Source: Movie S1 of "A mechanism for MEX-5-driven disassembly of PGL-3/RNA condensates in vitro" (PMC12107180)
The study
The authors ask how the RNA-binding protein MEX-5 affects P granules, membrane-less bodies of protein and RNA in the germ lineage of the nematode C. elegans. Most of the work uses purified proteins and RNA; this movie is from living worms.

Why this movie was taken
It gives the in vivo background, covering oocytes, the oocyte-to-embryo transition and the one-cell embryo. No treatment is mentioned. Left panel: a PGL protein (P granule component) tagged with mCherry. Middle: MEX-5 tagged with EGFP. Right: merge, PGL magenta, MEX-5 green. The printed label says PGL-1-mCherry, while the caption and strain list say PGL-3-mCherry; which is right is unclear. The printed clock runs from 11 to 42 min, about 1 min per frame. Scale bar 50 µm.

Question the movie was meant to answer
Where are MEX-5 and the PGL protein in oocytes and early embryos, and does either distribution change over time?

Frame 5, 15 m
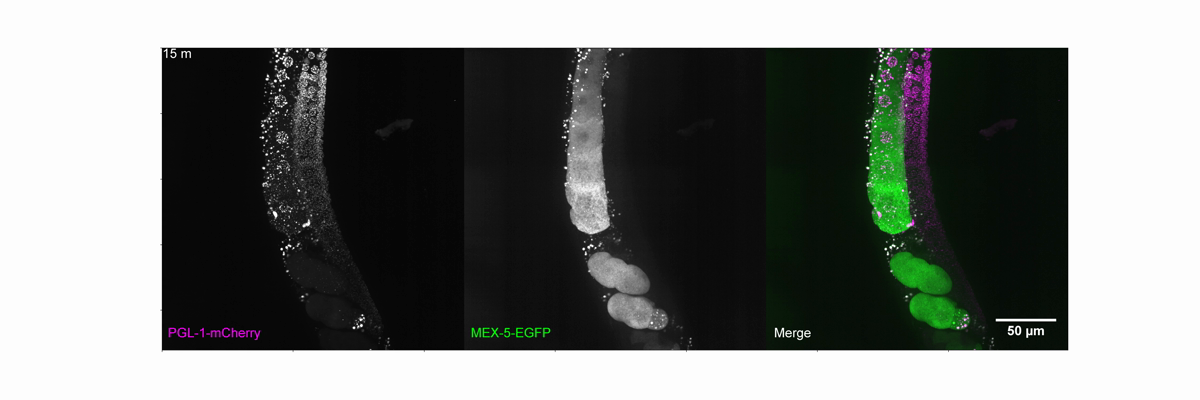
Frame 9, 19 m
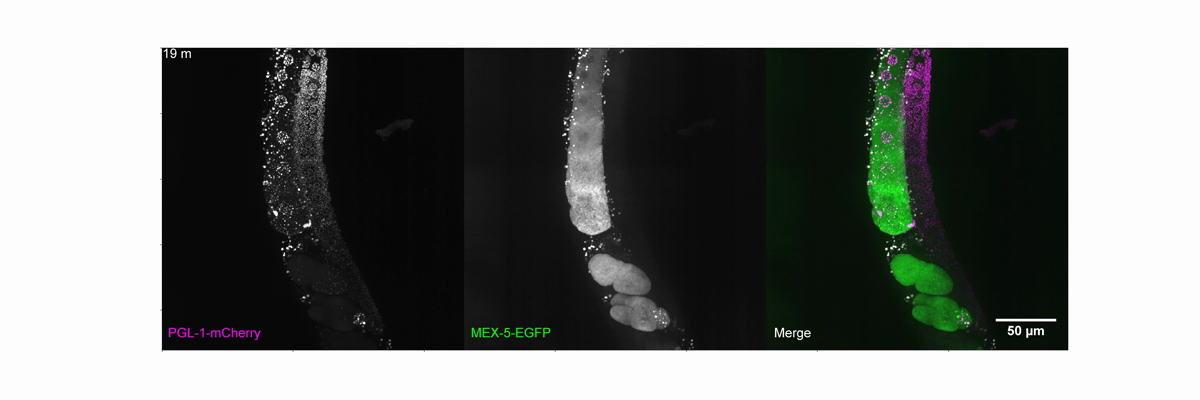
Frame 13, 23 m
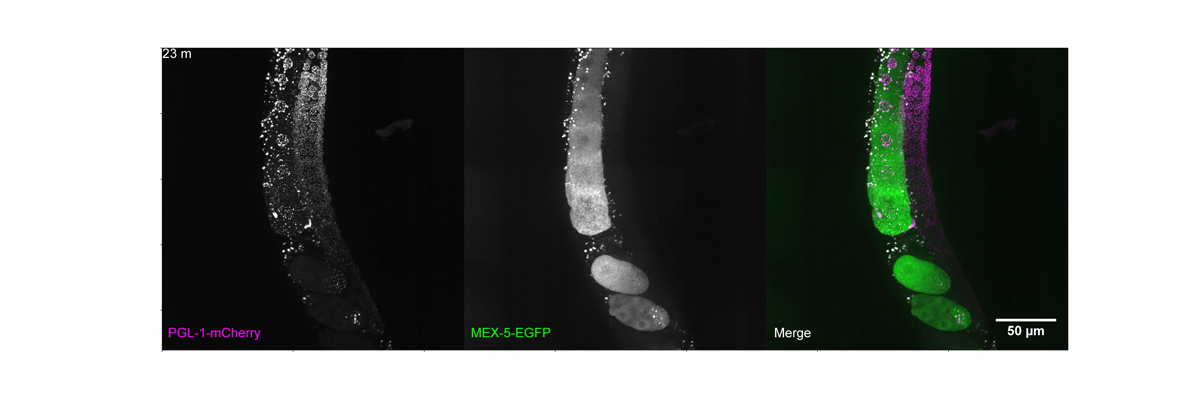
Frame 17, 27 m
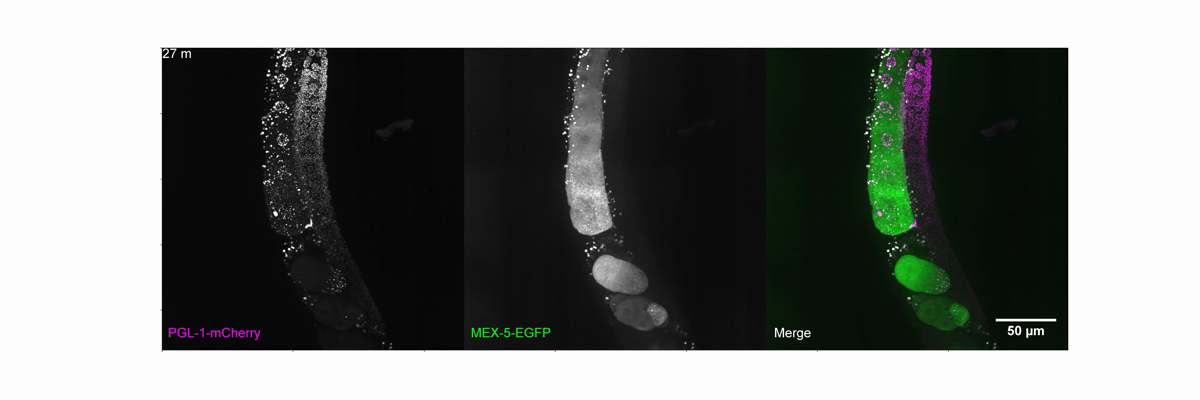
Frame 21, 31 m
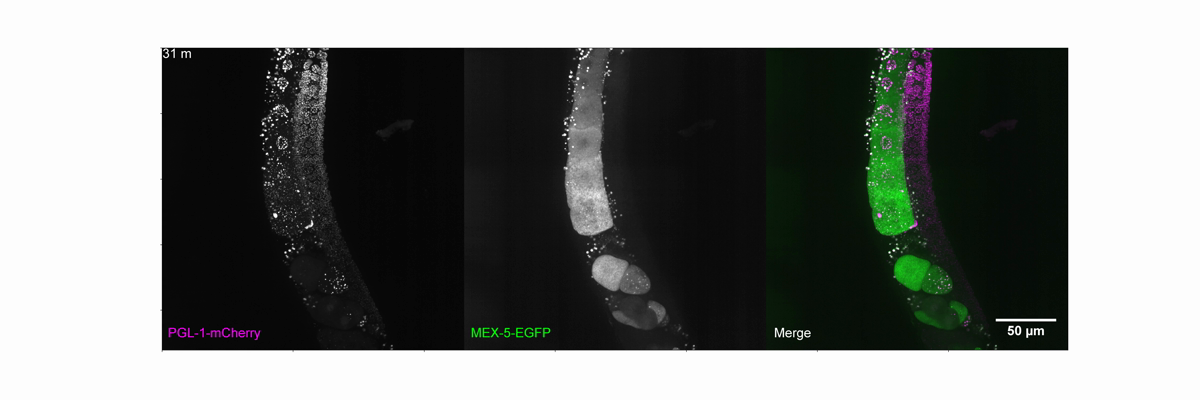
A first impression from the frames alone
The order of MEX-5 and PGL asymmetry appears to reverse between the zygote and P1. In the zygote, MEX-5 tilts toward the future anterior at 14-15 min, before PGL granules are clearly concentrated posteriorly at 17-18. After cleavage, P1's diffuse MEX-5 is nearly even at 31-32. Its PGL granules collect toward the outer edge from 33 min, while the MEX-5 tilt is clear only by about 35. If real, P1 granules start moving before a strong MEX-5 gradient exists, so another cue (cortical flow, attachment to the nucleus or cortex, or local PAR-1/MEG activity) could start segregation in P1 and MEX-5 could then reinforce it. The opposing pattern recurs in both cells, but the cause need not be the same. The one-minute sampling, a single plane and a P1 gradient of only about 1.2-fold make the order provisional.

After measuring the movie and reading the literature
No order reversal shown in the germline cell
In the one worm embryo filmed, germ granules and the protein MEX-5 looked as if they swapped which becomes lopsided first between the first cell and its germline daughter, but scoring both cells the same way does not show a swap, and the timing in the daughter is too noisy to rank.

What cannot be tested comes first. The movie holds one zygote that becomes one P1 cell, in one plane, at one-minute steps. The other movie has no embryos. Cause, flow, nuclear or cortical attachment, and granule movement versus dissolution are all untested.

In the C. elegans zygote MEX-5 gathers at the front and P granules persist at the back. The reader proposed that MEX-5 leads in the zygote but granules lead in P1. I measured both channels in every frame.

Parts of the description hold. Zygotic MEX-5 tilts at 14-15 min, with a front/back ratio of 1.12 then 1.22. In P1 the MEX-5 slope is weak at 31-32 min (1.12) and clear by 35 (1.27), while granules shift outward over 33-35 min.

The reversal does not hold when both cells are scored the same way. Using the time to reach a quarter or half of the rise, granules come before MEX-5 in 16 of 16 zygote settings, by 0.9-4.3 min, and 9 of these exclude zero. Front granules fade from 11-16 min, before back granules brighten strongly at 18-20. These early front granules may be leftovers from the oocyte, so the zygote score is not proof that granule segregation truly leads.

Two measurements go against my reading. First, in P1 the same test puts granules earlier in 23 of 24 settings, by a median of 0.3-1.7 min. Zero lies inside the limits of all 24, and the settings share one data set. Fitted onsets centre near zero, and 12 of 12 include it. Second, a zygote measure weighted to the brightest spots, with the embryo edge included, puts MEX-5 first by 3.5-4.75 min. Pairing these two unlike measures recreates the reader's reversal. A simulated lead of 2-3 min in P1 would have been missed, so a small lead there is unproven rather than excluded.

The simplest reading is that P1 begins with an inherited slope and posterior granules, weakens briefly, and rebuilds both over the same few minutes. That it re-uses the zygote's machinery is inference.

The source paper describes only the one-cell pattern; all five figures were viewed and none shows this experiment. The nearest paper, Smith et al., already reports that MEX-5 timing does not match PGL-3 asymmetry in the zygote. Wang et al. show front-side granule loss in P1. What is left is a possible one-minute granule lead in one P1. I score the reversal as not real and interest as low.

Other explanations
1. Granules slightly lead MEX-5 in P1, with or without a separate cue (about 15%). For: 23 of 24 rise-time settings, median lead about 1 min. Against: 24 of 24 limits include zero; onset fits centre on 0; the same order is seen in the zygote, so it is not a reversal; a noisy smooth slope can cross a level later than a few bright granules.

2. A real reversal, zygote MEX-5 first and P1 granules first (about 8%). For: zygote bright-spot flux in 2 threshold settings; Smith et al. report MEX-5 before PGL in zygotes. Against: 16 of 16 edge-excluded zygote settings put granules first. The earliest anterior spots may be leftover oocyte granules, fading independently of polarity, so the zygote measure is itself open to question.

3. Out-of-focus light from bright AB makes much of the P1 MEX-5 slope (a contributor; about 15% as main cause). For: steepest next to AB, AB edge moves toward P1 after 38 min. Against: in windows away from AB the ratio rises 1.12 to 1.41 over 31-38 min while AB dims a little.

4. Focal-plane loss of granules. P1 spot count falls from about 30 to 13, so position change cannot be separated from dissolution or focus.

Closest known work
Nearest: PMC5262379 (Smith 2016; opened by passages). In the zygote MEX-5 and MEG-3 gradients appear during polarization while PGL-1 stays uniform until later; it says the MEX-5 gradient "does not correlate temporally with, and is not sufficient for, PGL-3 asymmetry". Same: timing mismatch in the zygote used to argue for another factor. Differs: its order does not match my granule-first zygote score, which counts fading anterior spots; no P1 onset comparison found.

PMC4296509 (Wang 2014; opened by passages): P granules disassemble in the anterior of P1 and go only to P2 in wild type; this fails in meg-1 (meg-2) embryos. Same: segregation within P1 and a factor beyond MEX-5. Differs: no paired MEX-5 timing found.

PMC9686995 (opened by passages): P granules segregate through four P divisions. PMC7859328 (opened by passages) and PMC11670235 (opened by passages): MEX-5/PLK-1, no within-P1 timing found. PMC7886744: no match.

Left as new: only a possible, statistically unresolved lead of about 1 min of granules over MEX-5 in one P1.

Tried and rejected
My first draft said P1 onsets differed by 0-2 min and granules were never first; this was too strong, since a check had medians to -1.4 min and the rise-time test leans to granules first. Otsu AB/P1 split shrank P1 after 38 min; replaced by fixed axis positions. First PGL crop used the wrong panel origin, corrected in checks. Bright spots at the anterior edge biased zygote flux; edge excluded in checks. No repeated frames (frame differences 0.8-1.9). Tracking single granules not tried: 1-min spacing and 1-2 px granules give no reliable identity.

